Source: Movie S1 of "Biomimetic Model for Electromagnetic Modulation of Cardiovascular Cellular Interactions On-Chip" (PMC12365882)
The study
The authors build an organ-on-chip with electrically conductive, magnetically responsive fibre or hydrogel scaffolds. They place cardiomyocytes made from human induced pluripotent stem cells (iPSCs) on it, alone or with human endothelial cells (HUVECs), and test what electrical and magnetic stimulation do to them.

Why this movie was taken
It is a functional check of the starting cells, before any scaffold, stimulation or endothelial cells. It shows a culture of the Gibco episomal human iPSC line being differentiated into cardiomyocytes, at day 10 of differentiation (main text; the supporting file list says day 11). Single panel, greyscale transmitted-light image with no fluorescent marker; the black side bands are only video padding. Scale bar 100 µm. No clock is printed, and the frame interval and playback speed are not given; many frames are repeats. The paper does not identify the individual structures in the field.

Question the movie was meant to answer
Do the cells in this culture show spontaneous contractile movement at this stage, and if so, where in the field, how often and how evenly?

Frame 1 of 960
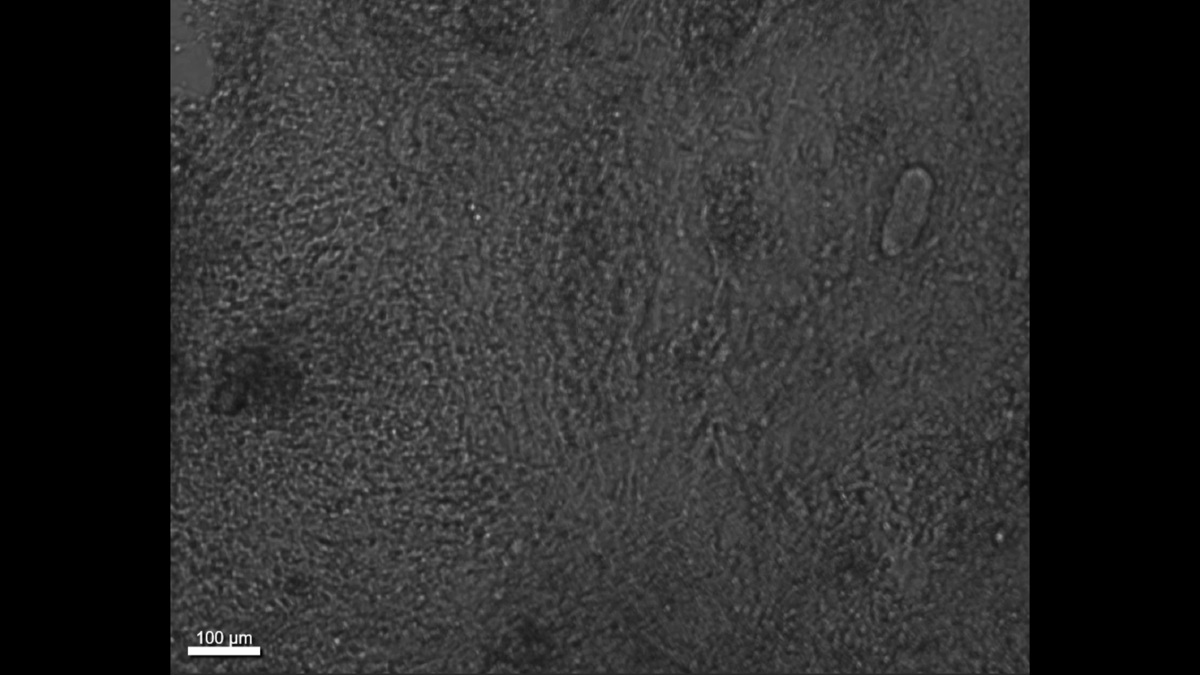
This culture is a sheet of human iPSC derivatives partway to becoming heart muscle, and at about day 10 the first working cardiomyocytes would be expected. In iPSC-cardiomyocytes generally, immature cells depolarise on their own through pacemaker currents and calcium cycling. Calcium entering through L-type channels, plus some released from the sarcoplasmic reticulum, binds troponin and lets myosin shorten the young sarcomeres. Gap junctions can pass the excitation on, so coupled cells beat together, while adhesions drag non-contractile neighbours along passively. The movie asks whether this machinery already runs unprompted, and how regularly and how widely.

The cells have grown into a nearly continuous, crowded layer, with only a small bare patch at one corner. The layer is uneven: tightly packed, cobblestone-like cells fill one side, more elongated, streaming cells cross the middle, and darker patches probably mark places where cells have piled up thickly enough to block light. Such variety fits a mixed differentiation, but without a marker, shape cannot tell cardiomyocytes from stromal or other cells. A smooth-edged oval body about 125 µm long, far larger than a typical single cell here, could be an aggregate or a fluid-filled vesicle. One still frame cannot show beating, so it serves as the reference position for any later displacement.

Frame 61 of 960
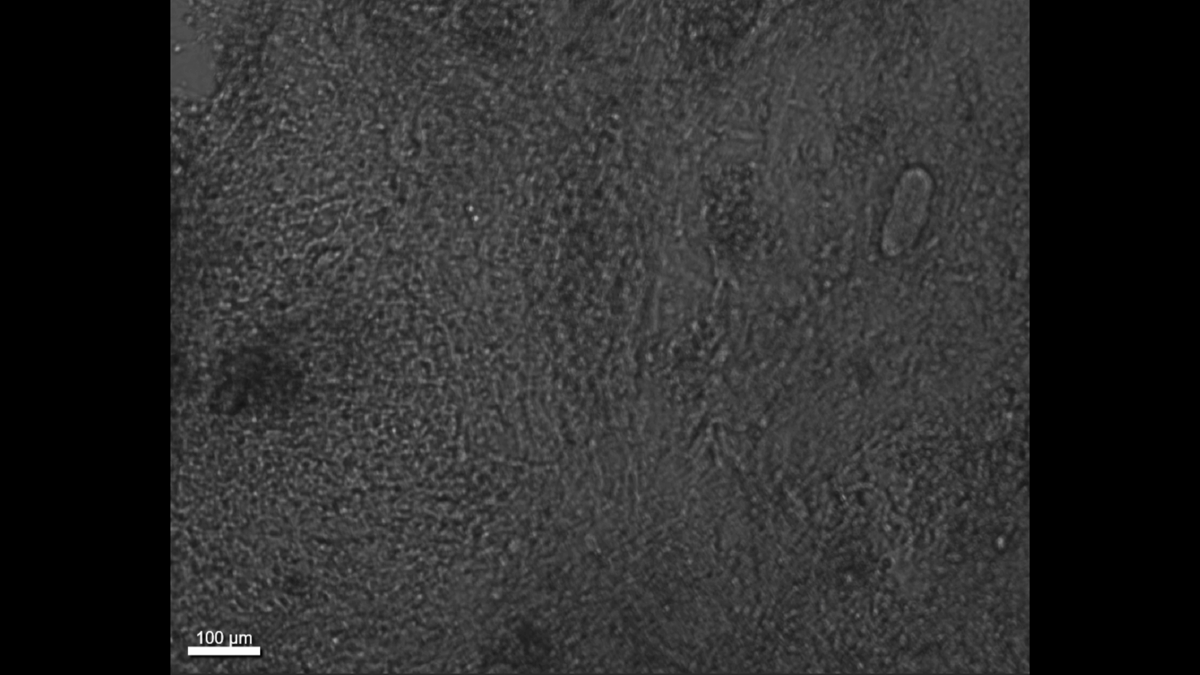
The sheet begins to move on its own, the first sign that cells are generating force. It stays essentially still to about frame 49, then shifts abruptly by 55 and further by 61. The paired granules have moved about 3 µm, the streaming cells nearly 5 µm, and cells lining the bare patch almost 3 µm inward, away from the gap. The oval body moves about half a micrometre and the forked strands under 1 µm, so this is local deformation, not stage drift.

A bright body near the margin opposite the cobblestone cells has moved farthest, about 7 µm, and in the other direction, away from that tissue. Cardiomyocytes shortening and tugging attached neighbours would deform a layer this unevenly, while a second contractile patch could lie near that margin. One displacement without a return is not yet a beat. The earlier stillness says little about resting time, because an on-screen cursor suggests the clip was paused.

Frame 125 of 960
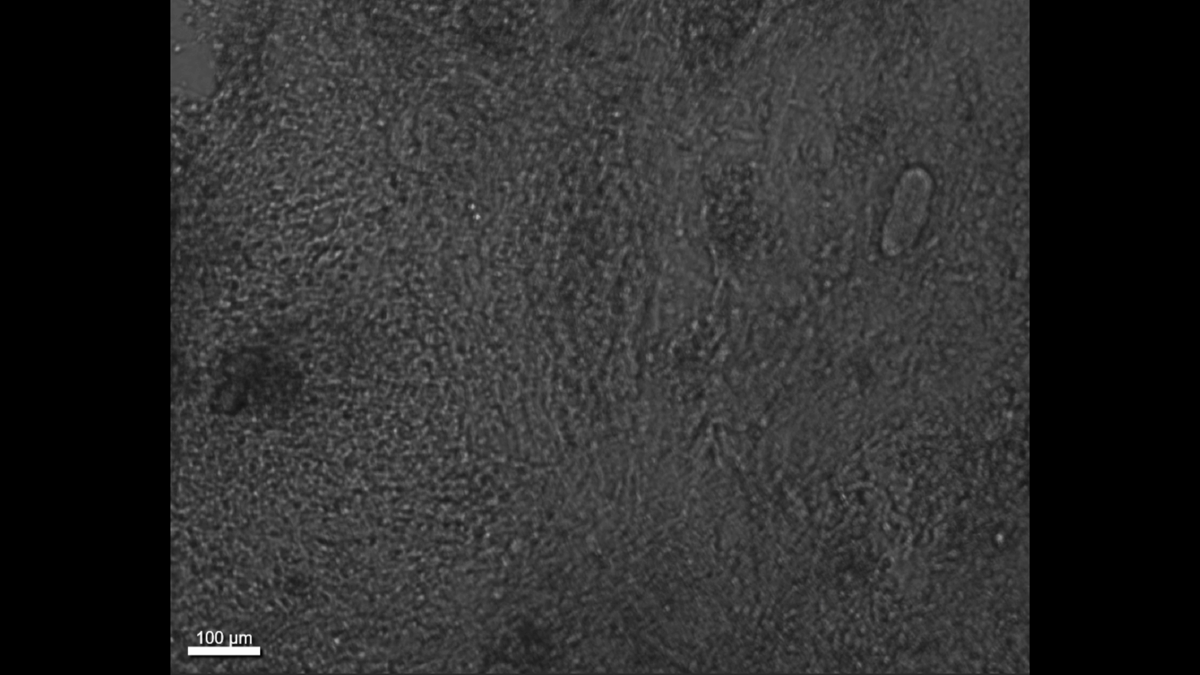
The sheet completes a twitch: it goes on tightening, peaks briefly, then lets go. From frame 61 the deformation grows to about 95, when the granules are nearly 4 µm and the streaming cells about 7 µm from their starting places, and it reverses from about 97. By 125 the granules are back, while the streaming cells still have about 2 µm to go and the bright body near the opposite margin just over 1 µm of its 8 µm.

At the peak, cells on both sides of the cobblestone tissue have moved toward each other, closing on the ground between the thick dark patch and the streaming cells. Inward convergence followed by return to the start is what cardiomyocyte shortening and recoil would produce, and it argues against creep or a focus change. Frame 125 is therefore probably late relaxation, as calcium leaves the myofilaments and stretched neighbours pull back. Streaming cells and the margin of the bare patch lag, so release is uneven. Real time is unknown, so this gives no beat rate.

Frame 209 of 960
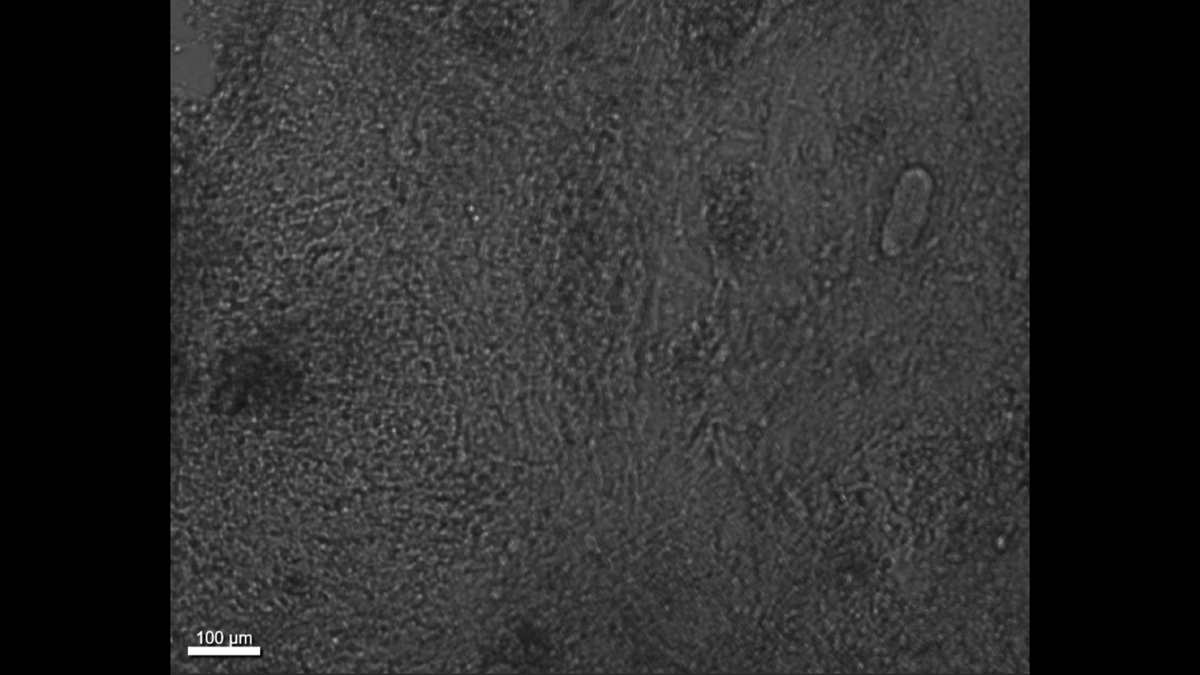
The sheet rests and then contracts a second time. Relaxation from the first twitch finishes by about frame 150, and the cells then hold their starting shape to about 190. At 191 the tissue below the thick dark patch shifts by about 0.3 µm, and at 197 the whole contractile region begins to move. By 209 the granules have travelled 2.5 µm, the rounded cell below the streaming region over 4 µm and the streaming cells over 5 µm, mostly 60–75% of their earlier peak. The dark lobe at the margin of the thick patch loses its sharp outline as tissue there bunches or tilts.

The bright body near the opposite margin starts within the same image but has already covered nearly 90% of its range, so it reaches full displacement sooner. Excitation passing quickly through gap junctions would start both regions nearly together, with local stiffness and force setting how fast each deforms. Motion alone cannot locate a pacemaker.

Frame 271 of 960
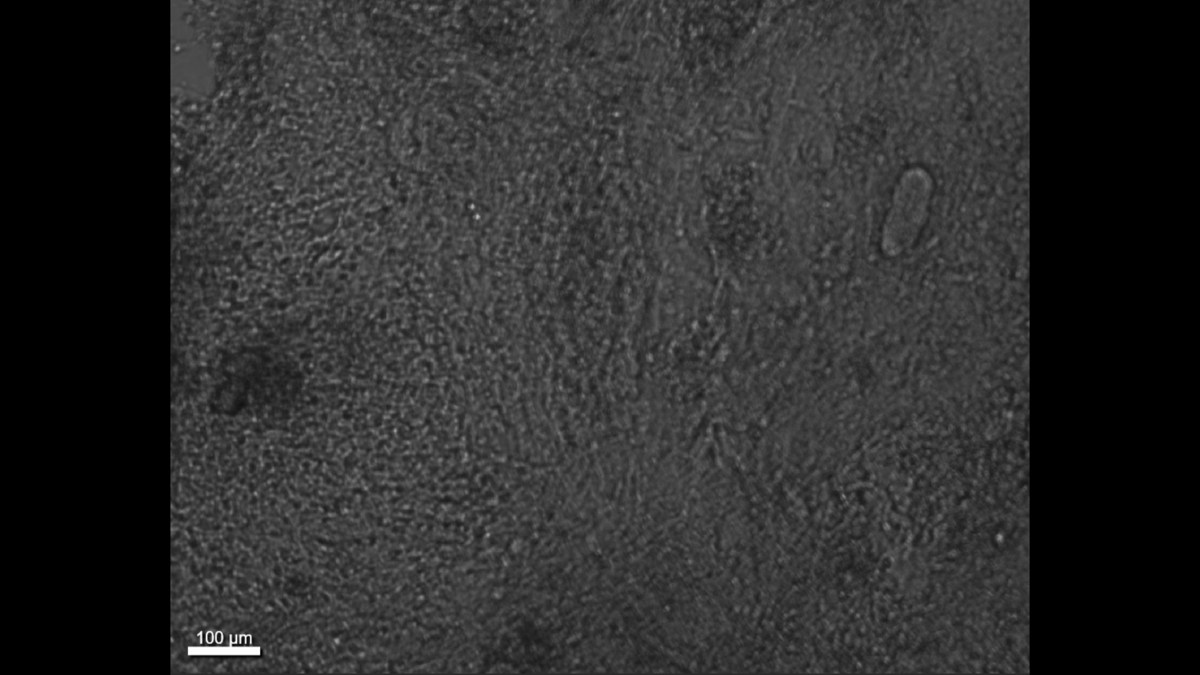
The sheet finishes its second contraction and mostly relaxes. Shortening continues past frame 209 to a peak near 243, where the granules are about 3.4 µm, the rounded cell about 6 µm and the streaming cells about 7 µm from rest, matching the first beat. Release begins at about 251, is halfway by 257–271 depending on the place, and at 271 has returned the granules completely, while the streaming cells and the margin of the bare patch still lag by about 1.5 µm. The dark lobe of the thick patch has a crisp outline again.

A smooth rise and fall with only a brief peak fits a muscle twitch, in which calcium binds and then leaves the thin filaments, better than a switch between two held shapes. The bright body near the opposite margin returns in the same period from its 8 µm excursion. The oval body moves less than 1 µm, so the quiet tissue around it is barely strained.

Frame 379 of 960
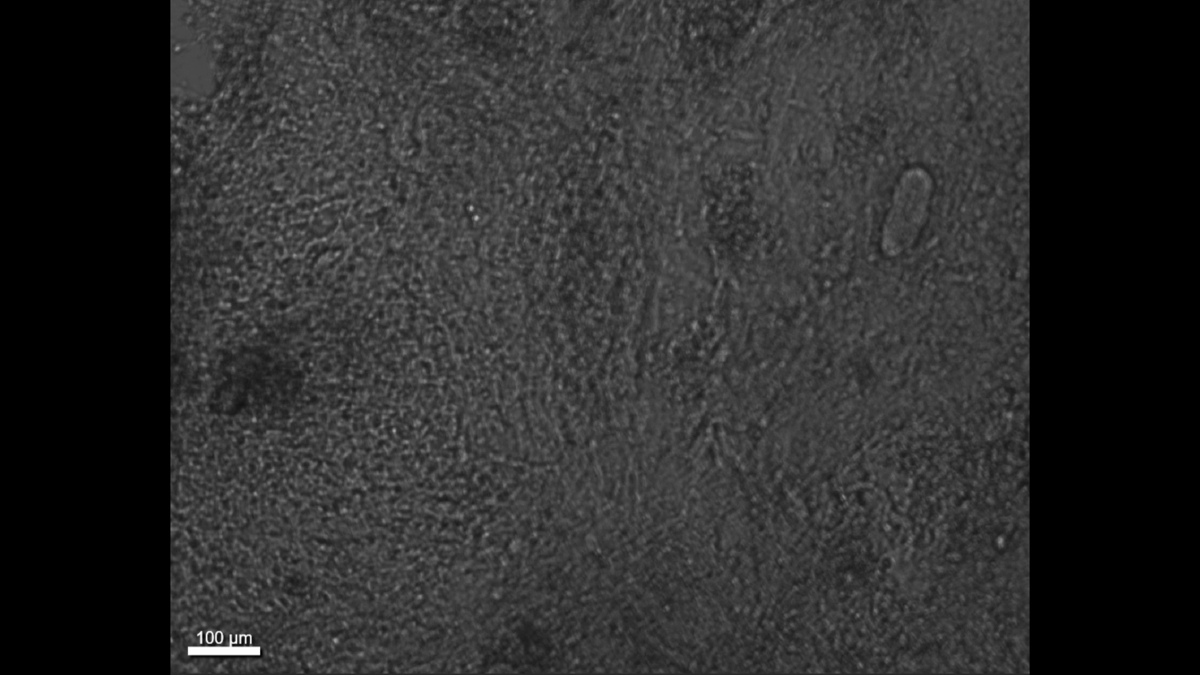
The sheet finishes relaxing, rests, and starts a third contraction. The last lag in the streaming cells and around the bare patch disappears by about frame 300, and the cells lie at their starting positions until about 365. From 367 they move again, and by 379 have covered about half of their usual excursion: granules 2.3 µm, streaming cells 4 µm, and the dark lobe of the thick patch blurred once more. The bright body near the opposite margin is already about 6 µm out, ahead of the cobblestone side in its share of the movement.

The crisp shape is where the tissue waits and the converged shape is only visited, so crisp is most likely the relaxed state. Between beats, pacemaker currents and calcium cycling would be bringing cells back toward threshold, though neither is measured. In other human iPSC-cardiomyocyte sheets, one excitation wave can trigger contraction starting at several sites (PMC7511828), which would suit two regions that start together but move differently.

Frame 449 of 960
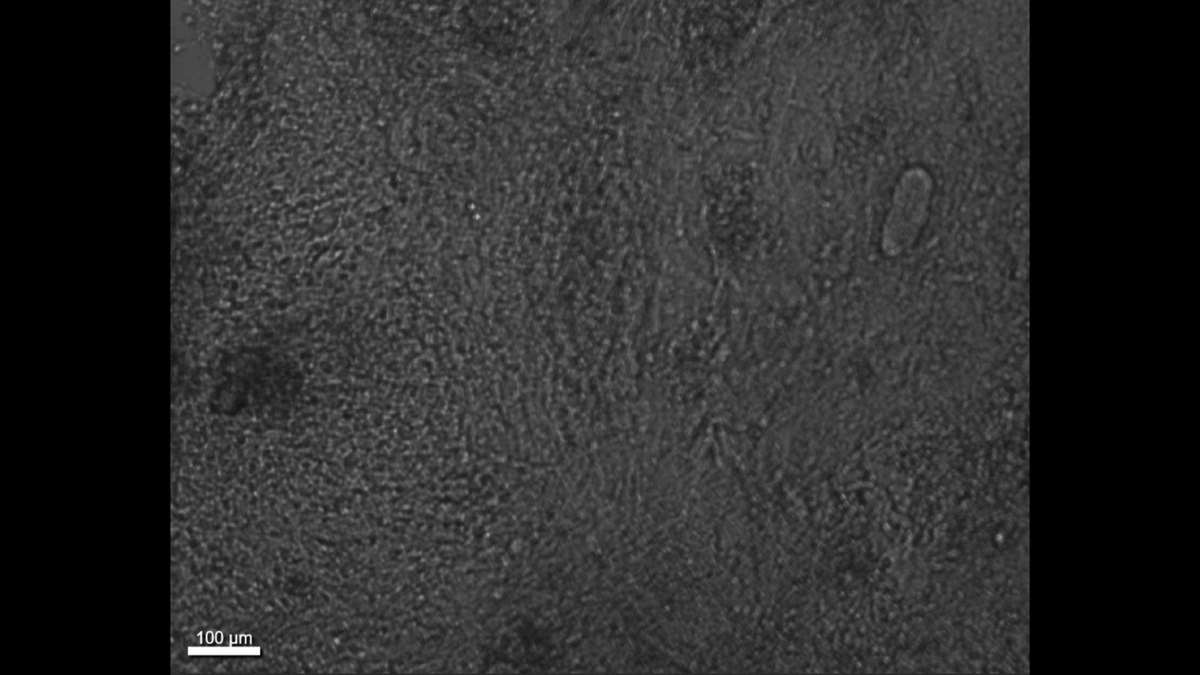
The sheet reaches its third peak and relaxes again. It tightens until about frame 411, begins to release near 421, and by 449 the granules are home while the streaming cells remain nearly 2 µm short. At the peak, the tissue around the thick patch and between the granules and the streaming cells has shrunk by a few per cent in area. The lower border of the streaming region, where it meets the quiet tissue, is stretched instead. That pattern suggests active cardiomyocytes in the shrinking zones and passive or weaker neighbours at the border.

The bright body near the opposite margin makes an 8 µm excursion, as in each earlier beat, and moves away from the cobblestone tissue rather than toward it. A direct pull across the quiet strip should draw it the other way, so a second contractile patch at or beyond that edge is more likely, probably coupled electrically to the first. The tissue between them shifts only about 1 µm.

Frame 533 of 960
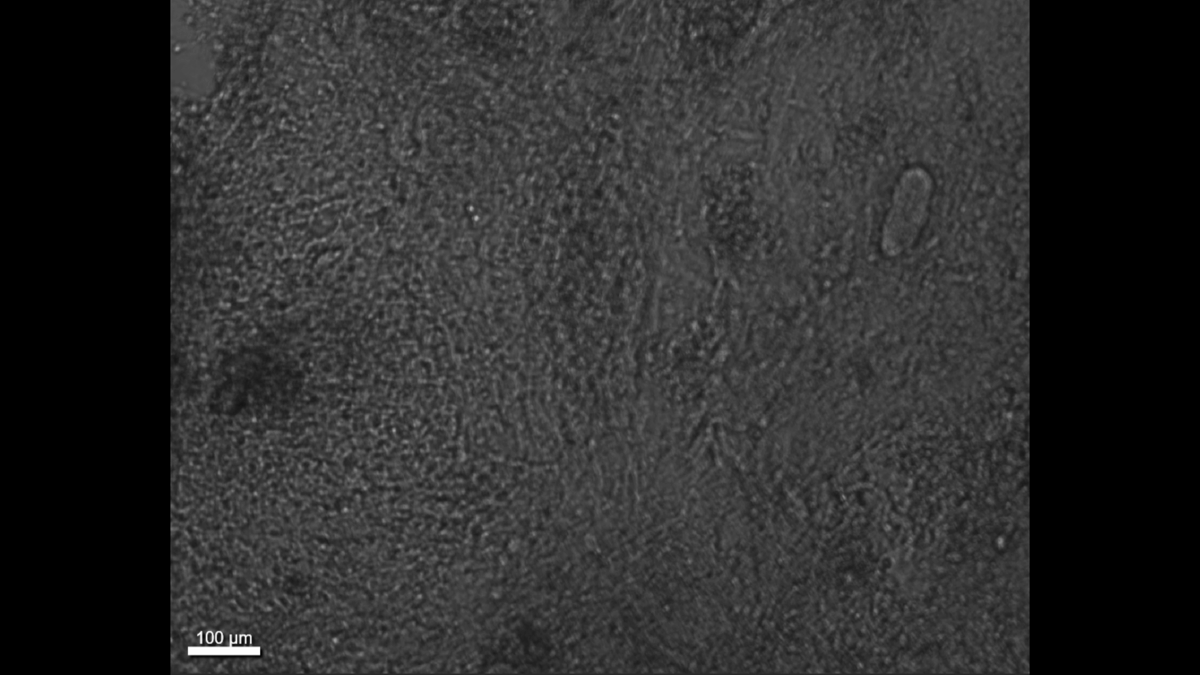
The sheet ends its third relaxation, rests, and contracts a fourth time. The streaming cells settle by about frame 480, and the tissue then stays put until a slight shift of about 0.3 µm below the thick patch at 511. General movement starts at 517, and by 533 the granules have moved 2.5 µm, the rounded cell over 4 µm and the streaming cells over 5 µm. The cobblestone tissue is closing on itself as before, and the dark lobe softens. The bright body near the opposite margin, already almost 7 µm out, again moves away from that tissue.

The slight early shift preceded the second beat too, but was not seen just before the third. It could be a small group of cells firing early on some beats, or a trace of the playback restarting. Onsets so far are roughly 145, 170 and 150 movie frames apart. Repeated frames blur each by only a few frames, so these intervals are not identical.

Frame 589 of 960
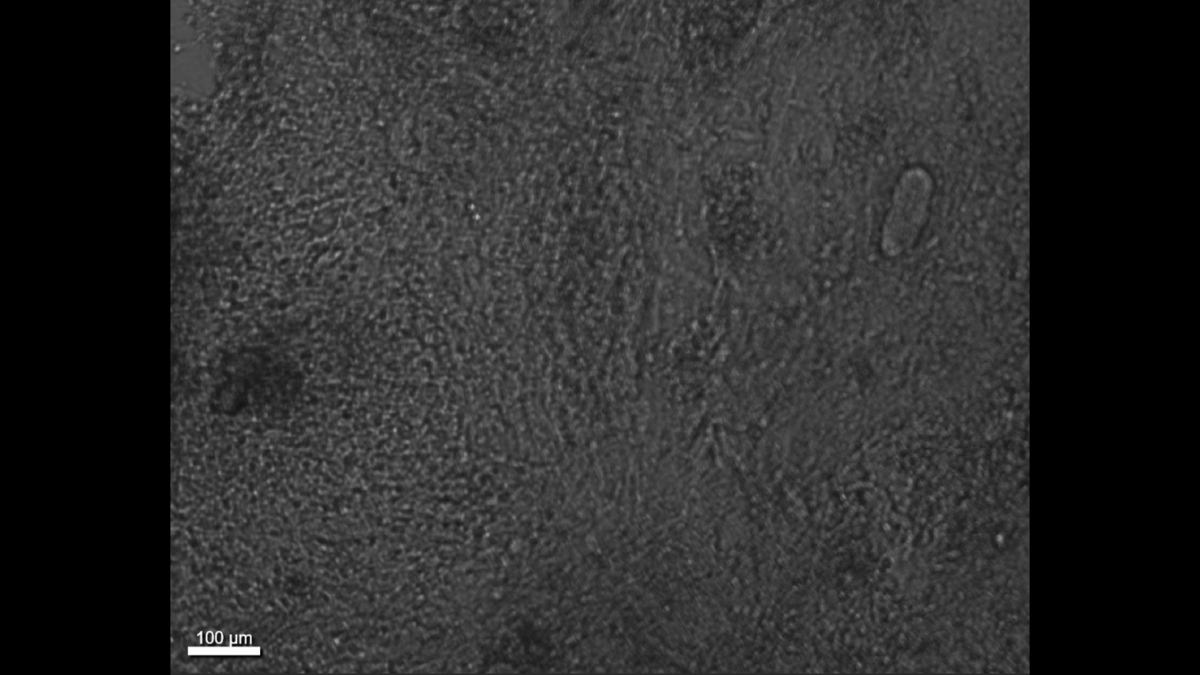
The sheet passes its fourth peak and is relaxing. The cells tighten until about frame 560, hold the extreme only briefly, and release from about 569. At 589 the granules and the upper end of the streaming region are back within 0.5 µm, but the streaming cells are still almost 3 µm and the bright body near the opposite margin over 2 µm from rest. The dark lobe of the thick patch is regaining its outline.

This ordering, with granules first and streaming cells last, recurs on each return. Calcium may be cleared at different speeds, or the streaming cells may be more heavily loaded by the tissue they strain. The bright body, by contrast, deforms fast and releases more slowly, as twitching muscle often does. In fine detail, including the less-than-1 µm motion of the oval body, this beat copies the second more closely than the first or third, hinting that the movie replays a stretch holding two beats.

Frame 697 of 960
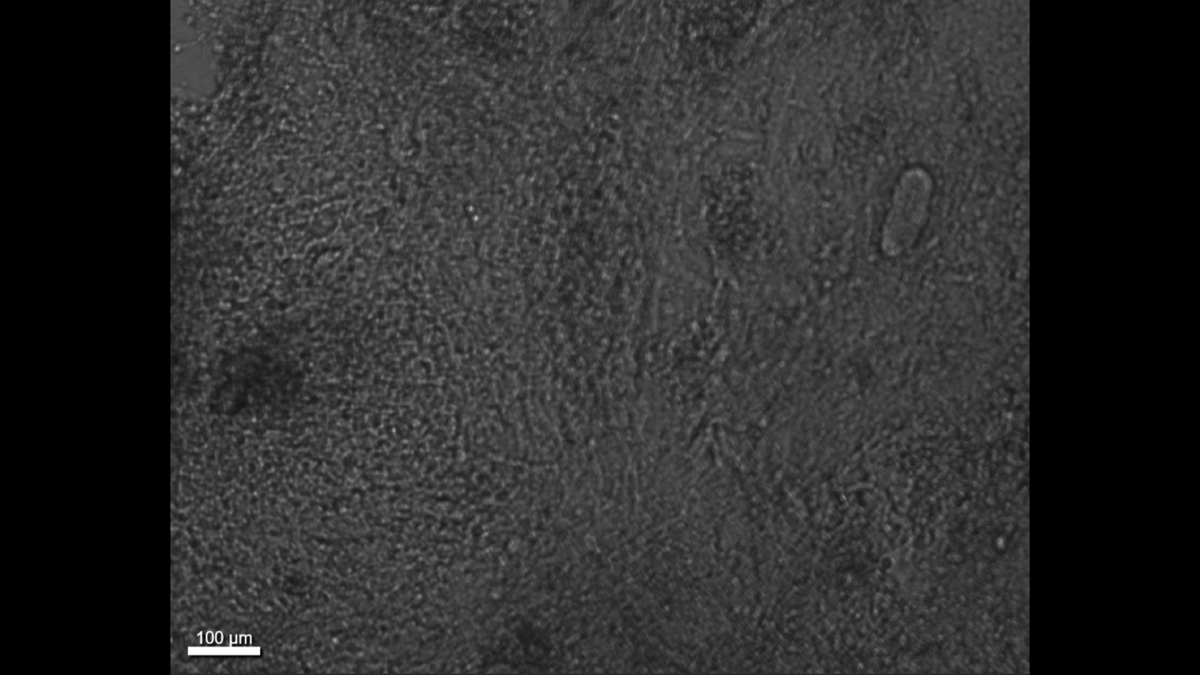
The sheet completes its fourth relaxation, rests, and contracts for the fifth time. Movement continues after frame 589 and is over by about 620, and the cells stay at rest to 683. From 685 they shorten, and by 697 most points have covered 70–80% of their range: granules 3 µm, rounded cell over 4 µm, streaming cells over 5 µm, with the dark lobe blurred. The bright body near the opposite margin is almost at its full 8 µm, away from the cobblestone tissue, having started within the same image.

A shared start fits one pacemaker source exciting both regions through gap junctions, although any delay shorter than one image would be missed. The start of this beat resembles the first and third, without the slight early shift seen before the second and fourth. Beats therefore come in two alternating versions. True beat-to-beat alternation in the muscle is possible, but replay of a two-beat clip explains such matching more simply, so repetition here should not be counted as proof of a stable rhythm.

